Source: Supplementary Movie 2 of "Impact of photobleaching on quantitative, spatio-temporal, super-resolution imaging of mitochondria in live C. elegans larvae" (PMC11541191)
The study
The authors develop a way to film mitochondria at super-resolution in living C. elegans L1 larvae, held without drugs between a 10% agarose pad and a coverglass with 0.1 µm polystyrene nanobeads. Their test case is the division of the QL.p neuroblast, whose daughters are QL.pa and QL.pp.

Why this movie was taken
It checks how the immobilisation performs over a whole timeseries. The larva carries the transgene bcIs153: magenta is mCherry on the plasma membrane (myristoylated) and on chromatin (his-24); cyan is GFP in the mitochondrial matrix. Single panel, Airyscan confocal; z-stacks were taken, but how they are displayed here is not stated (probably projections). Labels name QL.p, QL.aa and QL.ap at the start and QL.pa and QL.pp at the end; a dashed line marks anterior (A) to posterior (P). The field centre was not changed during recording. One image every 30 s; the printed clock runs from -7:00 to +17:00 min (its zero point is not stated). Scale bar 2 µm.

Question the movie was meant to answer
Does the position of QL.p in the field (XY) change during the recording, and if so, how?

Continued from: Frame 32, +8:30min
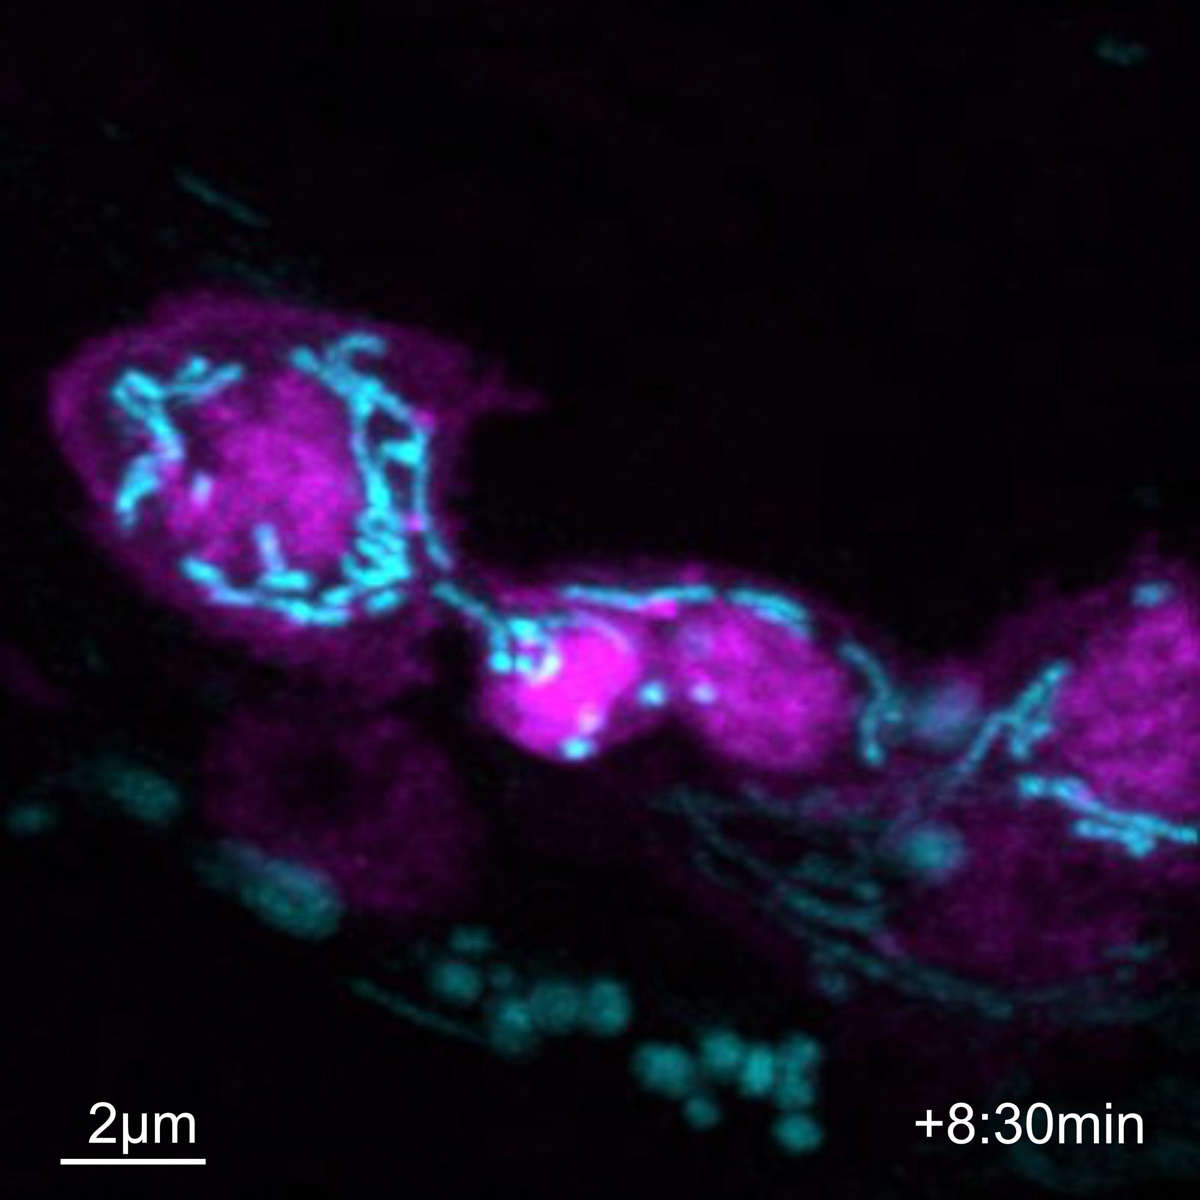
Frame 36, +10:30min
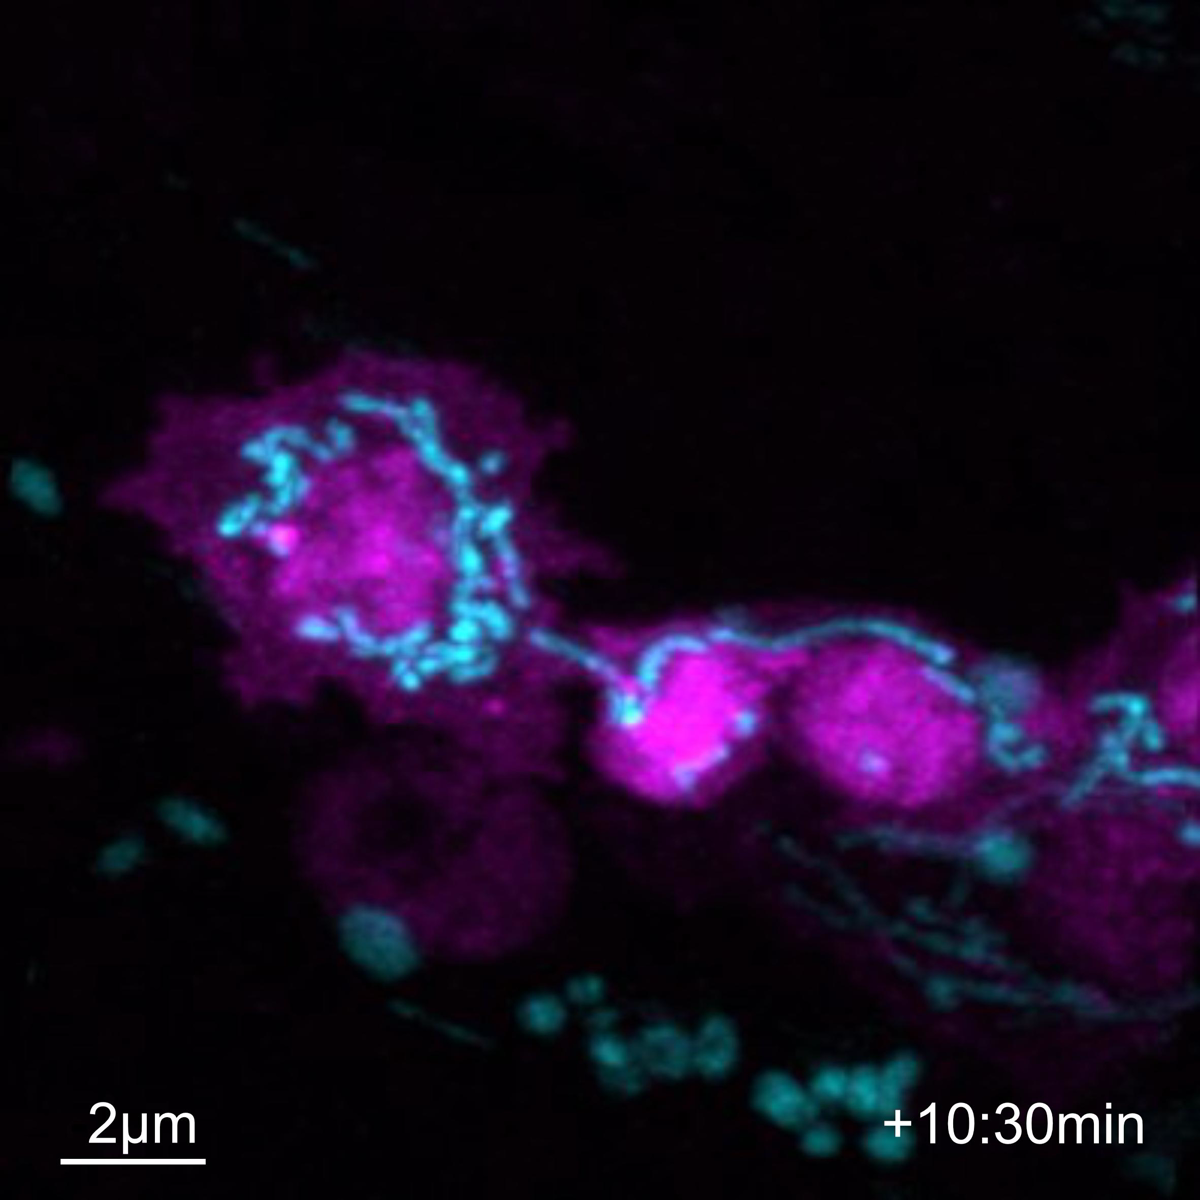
The larva settled briefly, then jolted again: QL.pp slipped about 1 µm posteriorly, hardly moved for 30 s, swung roughly 2.3 µm anteriorly, then rebounded about 2.7 µm. QL.pa, QL.aa and the epidermal nucleus beneath them followed, netting about 1.5–2 µm posteriorly, so this remains body movement, probably contraction and relaxation. Daughter chromatin spacing stays near 5 µm, making a passing tilt less likely for the earlier increase.

QL.pa roughened its smooth anterior margin into spikes, with a broad lobe by +9:30, probably through actin-driven protrusion. The posterior skirt persists even during the anterior swing, so I linked its disappearance too readily to body rolling. QL.pa's mitochondria curl closer around its mottled nucleus, beside a persistent mCherry spot that may be endolysosomal.

QL.pp's neck strand nearly touches QL.pa's network at +10:00, but a gap returns, still favouring divided matrix without proving abscission. A mitochondrial strand now seems to run from QL.pp over QL.aa; overlap is likelier than continuity between cells.

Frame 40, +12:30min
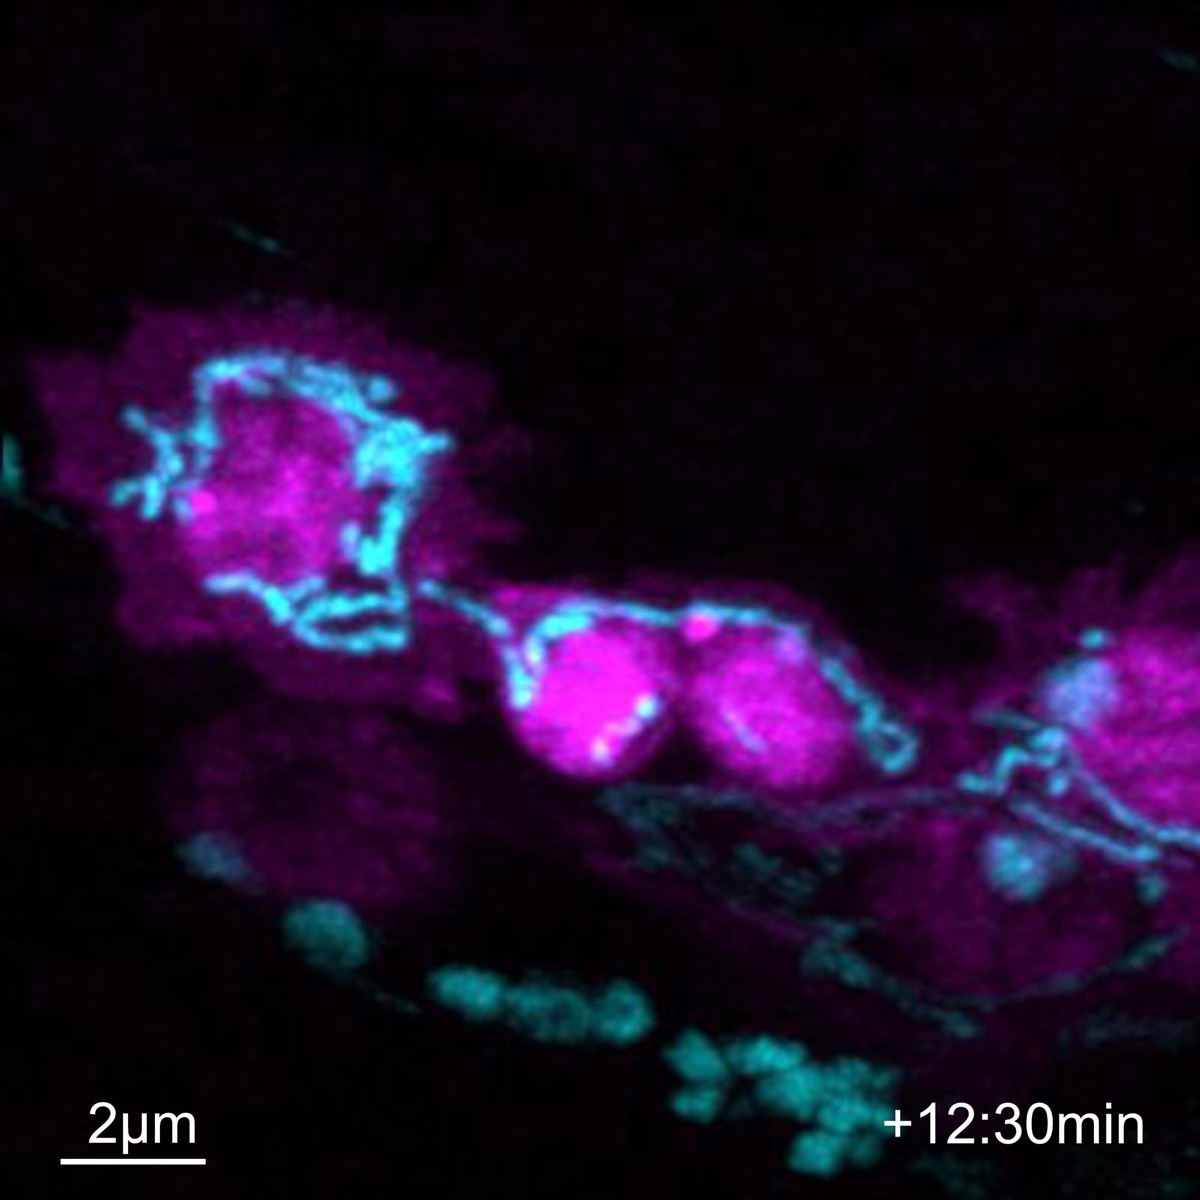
QL.pp is changing its nucleus: the dense bar of HIS-24::mCherry, about 0.6 as wide as long until +11:00, rounds to more than 0.8 by +12:30. Its nucleus is probably re-forming, later than QL.pa's, while its chromatin stays dense and even. No apoptotic fragmentation is visible.

The larva's movement starts gently and then builds into another anterior swing. QL.pp creeps about 0.4 µm posteriorly in each of the first two intervals, then reverses by 0.8 µm and another 1.3 µm. QL.pa, QL.aa and the epidermal nucleus follow the same course, so this is body movement. QL.aa draws slightly away from QL.pp during the creep, then closes on it by about 0.3 µm in each reversal step, while QL.ap returns to view; such local stretching and shortening suits muscle activity, though tilt is possible.

QL.pa's mitochondria merge visually into more continuous strands and loops around its mottled nucleus, perhaps through fusion or alignment. QL.pp's neck strand meets them at +11:30, then a narrow gap returns, so matrix continuity remains unresolved. The strand over QL.aa persists and its far end curls into a loop, probably QL.aa's own mitochondrion abutting QL.pp's. Between these cells, a faint mCherry streak condenses into a bright spot, possibly folded membrane or an endolysosome.

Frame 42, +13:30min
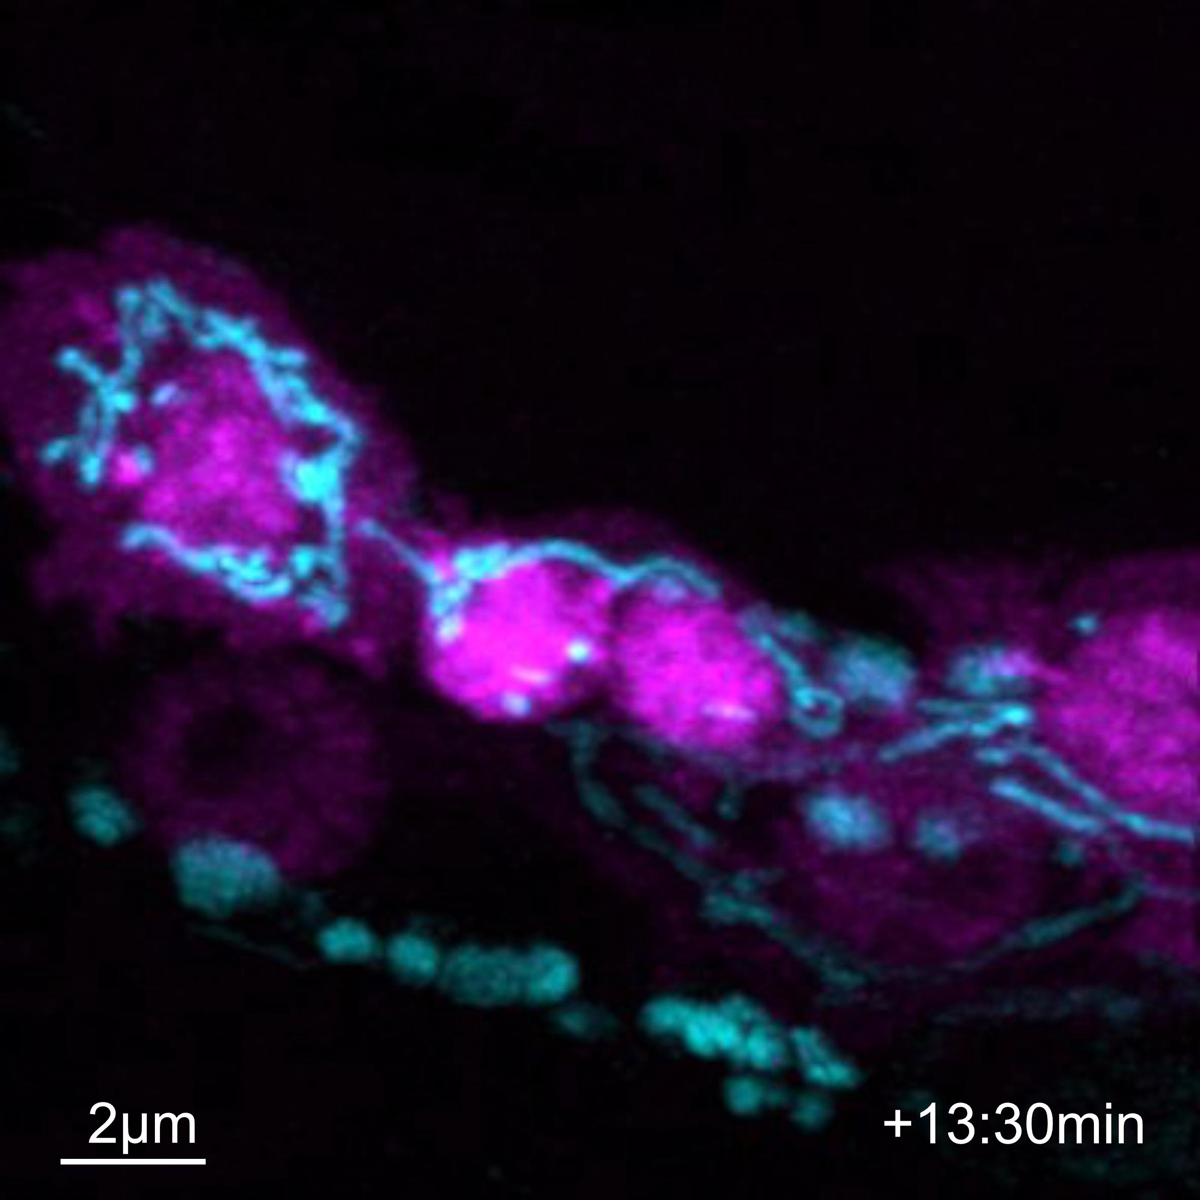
The larva's anterior swing slows and then resumes with a sideways component. QL.pp, QL.aa and the epidermal nucleus under QL.pa move only about 0.2–0.3 µm in the first 30 s, then QL.pp and QL.aa move about 1 µm and that nucleus about 0.7 µm. The cells pause and slide nearly together, with slight shear or bending, which again fits intermittent muscle activity.

QL.pa's posterior skirt narrows and its spikes smooth out, leaving the cell tapered toward QL.pp. Its mitochondria change from a rounded cage to an angular frame, and the stacked loops near the neck now form one bundle. Actin-driven reshaping could contribute, but rounded GFP bodies, probably autofluorescent gut granules, stand out more between QL.aa and QL.ap, so the depth or angle viewed may also have changed.

QL.pp's neck strand stays separated from QL.pa's network throughout, favouring divided matrix without proving abscission. The strand over QL.aa now ends partway, apart from its distal loop, through fission or tilt. The mCherry spot between QL.pp and QL.aa becomes a streak and then fades, making folded membrane likelier than an endolysosome. QL.pp remains unfragmented, its nucleus still rounding.

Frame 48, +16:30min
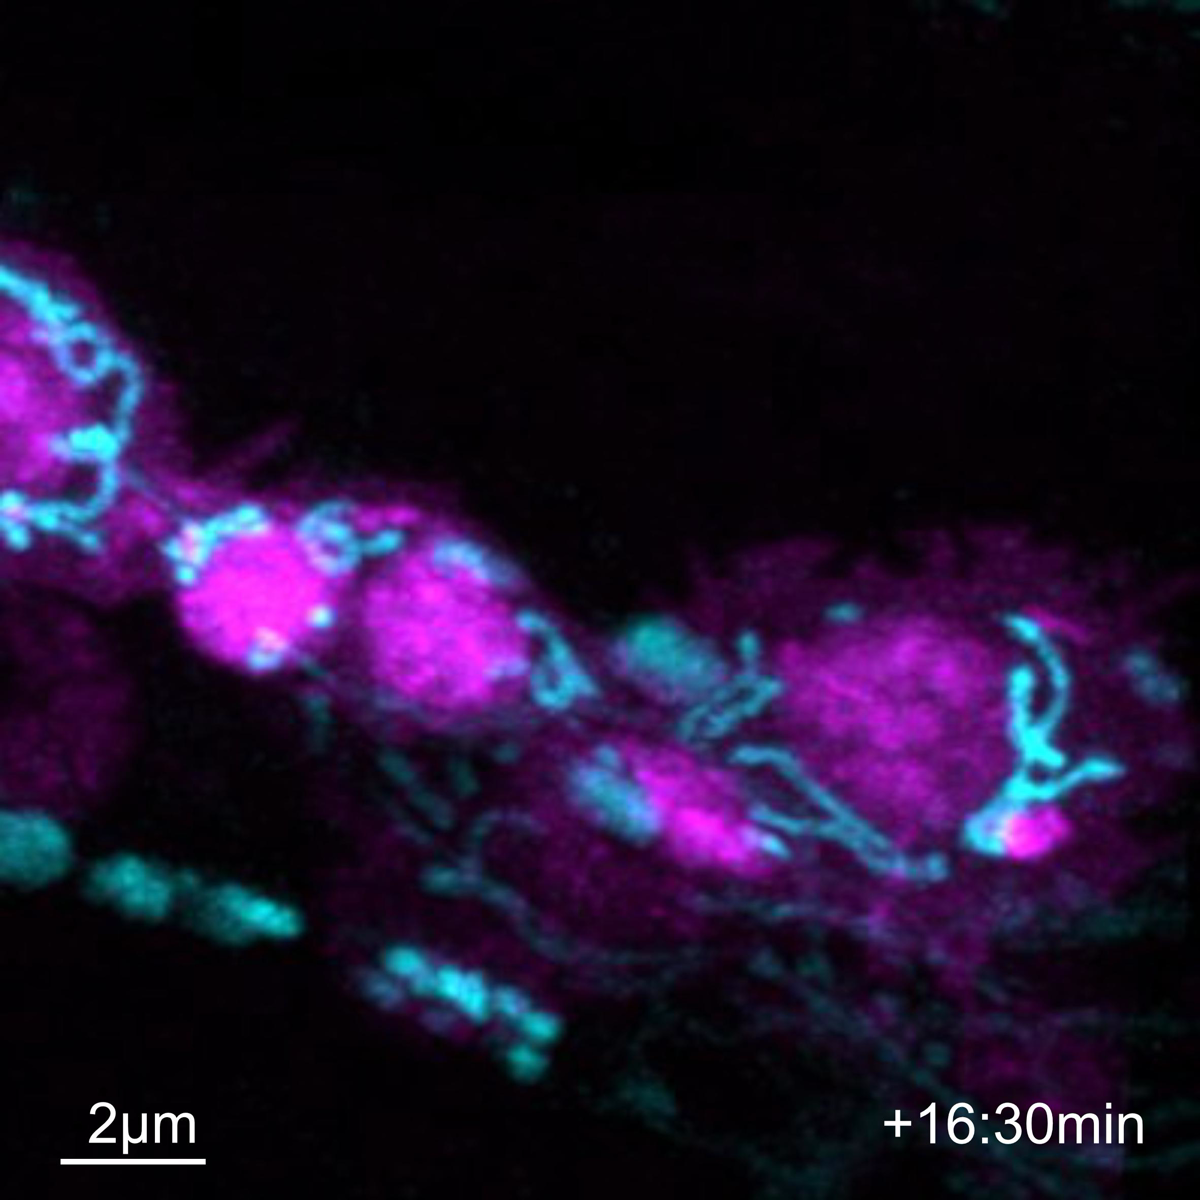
The larva keeps swinging, probably from intermittent muscle contraction. QL.pp shifts about 0.4 µm sideways and 0.4 µm back posteriorly, then alternates between anterior slips and a rebound: roughly 1.6 µm, 1.2 µm back, 1 µm, and finally 2.5 µm. QL.aa and QL.ap follow closely, while the epidermal nucleus under QL.pa lags on the smaller swings and catches up on the last, netting 3–3.6 µm anteriorly, so the body moves with some shear while the cells stay in place. A nucleus-like mCherry disc dorsal to the row at +16:00 lasts one image, so it is likelier a slice caught during a jolt than a new cell. QL.pa is now cut off by the field edge.

The strand over QL.aa, continuous again at +14:00, breaks up from +15:00 into short pieces and loops beside QL.pp. It stays broken through swings both ways, favouring fission or retraction over tilt. The mCherry spot nearby returns by +14:30 and persists, so I dismissed an endolysosome too readily. QL.pp's neck strand is now faint and seems to reach QL.pa's network, leaving matrix continuity and abscission unresolved. QL.pp's nucleus is now nearly circular and still evenly dense, with no fragmentation.

QL.ap comes into full view with a serrated, probably actin-driven margin; an intense mCherry body still lies beside its branched mitochondria.

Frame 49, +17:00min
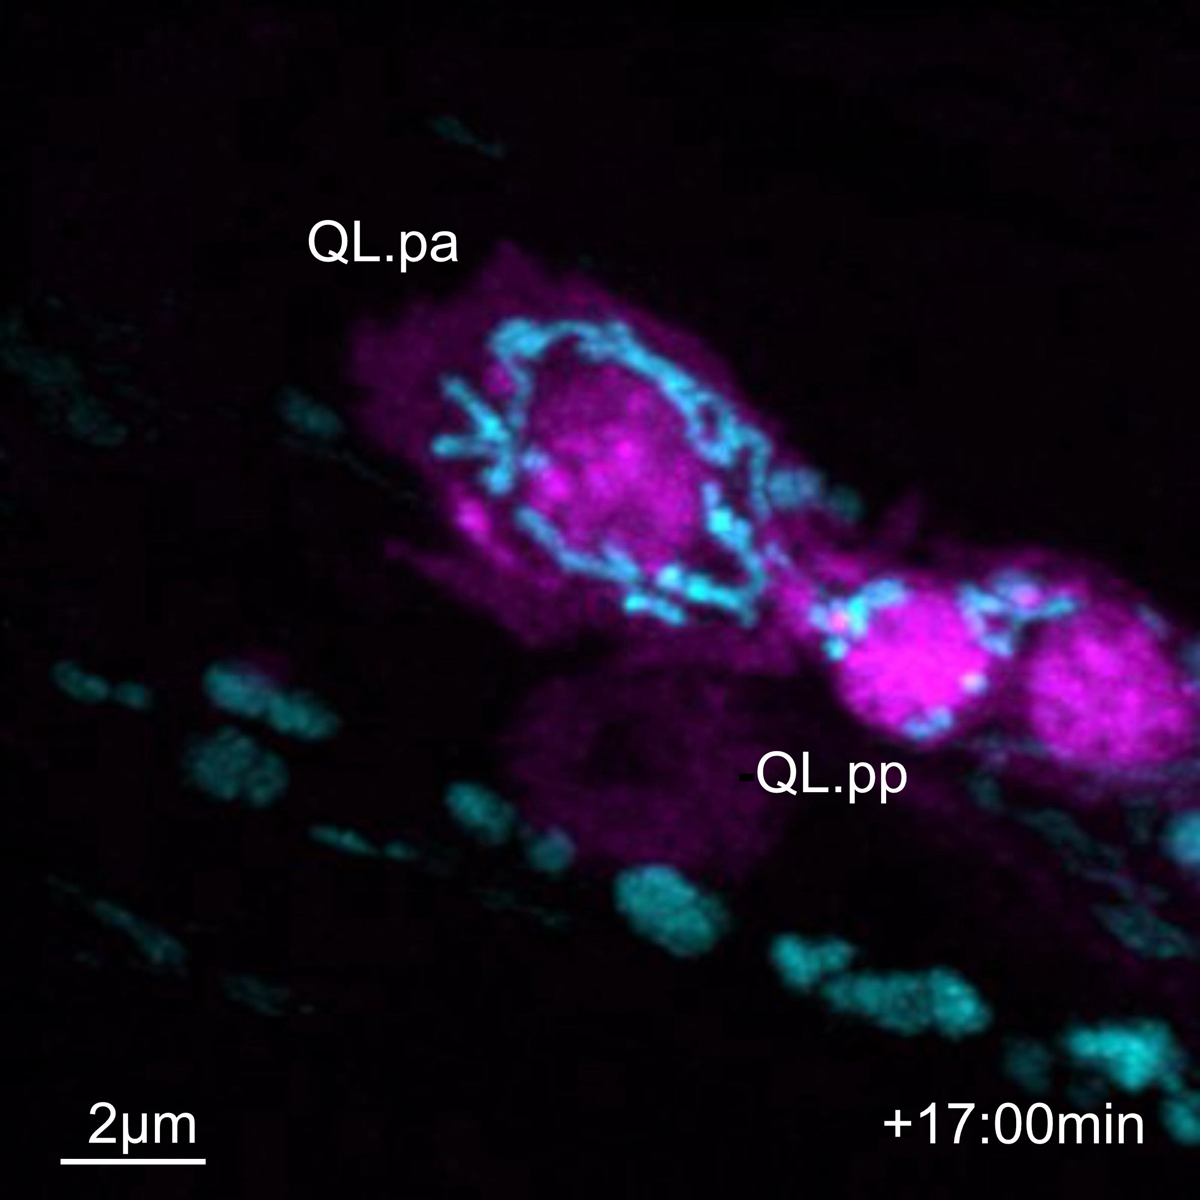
The larva makes by far its largest jump, carrying QL.pp about 9 µm posteriorly in 30 s. QL.aa and the mitochondria-rich tissue alongside keep pace, and the epidermal nucleus moves over 8 µm, so the body moved, not the Q-lineage cells. This overshoots the last few minutes' 3–3.6 µm anterior drift, so elastic recoil alone is unlikely; strong muscle activity, perhaps with slip against the agarose, fits better. Across the recording, QL.p and its daughters shift through irregular anterior–posterior jolts, usually up to about 4 µm, rather than steady drift.

The daughters ride this out intact: their chromatin stays about 5 µm apart. QL.pa returns to view with pale, mottled HIS-24::mCherry, a cage of mitochondria and a broad, probably still protrusive skirt. QL.pp stays small, compact and unfragmented, so its known apoptotic fate is not yet visible. A thin matrix-GFP strand in the neck reaches toward QL.pa's network, leaving abscission unproven. The mitochondrial loop between QL.pp and QL.aa now looks branched, possibly only through tilt.

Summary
QL.p divides asymmetrically inside a larva that keeps shifting. From -7:00 to -0:30 its chromatin forms one dense band, probably at metaphase, ringed by mitochondria that leave hollows where the spindle probably lies. At 0:00 the band widens and forks at one end, the first visible sign of anaphase; by +0:30 two HIS-24::mCherry masses are distinct. They reach about 2.6 µm apart at +1:30, 3.7 µm at +3:30 and 4 µm by +4:30, with the posterior set closer to its end of the cell. A furrow notches at +2:30 nearer the posterior chromatin and is nearly closed by +5:00, leaving a broad QL.pa and a small QL.pp. Matrix GFP shows that QL.pa keeps most mitochondria, which form a cage around its nucleus, as in other Q.p divisions, where anterior transport and posterior fission contribute (PMC12322191). QL.pp receives a few short pieces and a strand in the neck. QL.pa's chromatin turns pale and mottled by about +8:30, probably as its nucleus re-forms. QL.pp's stays dense, but rounds from a bar to a near-circle between about +11:00 and +14:30. Abscission is never demonstrated, and QL.pp shows no apoptotic fragmentation by +17:00.

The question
The movie answers this clearly: QL.p's XY position changes repeatedly, through irregular, largely reversible jolts along the anterior–posterior axis with some sideways motion and tilt. QL.aa, a fixed neighbour, moves more than 1 µm in 27 of the 48 intervals (median about 1.1 µm). Steps reach about 4 µm per 30 s (-4:30, +8:30), with quieter spells (+5:30 to +6:30). The final step, +16:30 to +17:00, is about 9 µm posteriorly. QL.p lies about 2 µm anterior of its start at 0:00, and the daughters' midpoint ends nearly 4 µm posterior of it. QL.aa and the epidermal nuclei follow, so the body moves; QL.pa's extra anterior displacement comes from division. QL.pa is partly lost from the field at +8:00 and +16:30. Supplementary Movie 1, apparently the stack behind +1:00, shows the cells sliding about 2 µm within one stack, so some jolts last only seconds. The authors attribute such shifts to occasional muscle contractions; nothing here reports muscle activity directly. Z movement cannot be judged.

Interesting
First, QL.p keeps a thin, changing sheet through metaphase and anaphase, and QL.pa inherits it. Mitotic rounding may therefore be only partial, leaving migratory actin machinery active. I am fairly sure of the persistence, but not of the mechanism. Q-cell-specific LifeAct with acute Arp2/3 or Rac inhibition would test it.

Second, a matrix-GFP strand occupies the neck from cytokinesis to +17:00, fading late and intermittently appearing to touch QL.pa's network. The bridge may stay open or trap a mitochondrion; overlap in projection is equally possible. Photoactivating matrix GFP in one daughter, alongside a midbody marker, would distinguish continuity from overlap.

Third, QL.pp's nucleus rounds several minutes after QL.pa's chromatin has become mottled, and stays denser. This could reflect its small size, slower nuclear re-formation or early death commitment. Death itself is not expected so soon: in drp-1 mutants QL.pp dies on average 208 min after division (PMC12322191). The difference is clear, its meaning uncertain. Comparing nuclear-import and lamin reporters in wild type, ced-3 mutants and pig-1 mutants, whose Q.p daughters are equal in size, would separate these explanations.

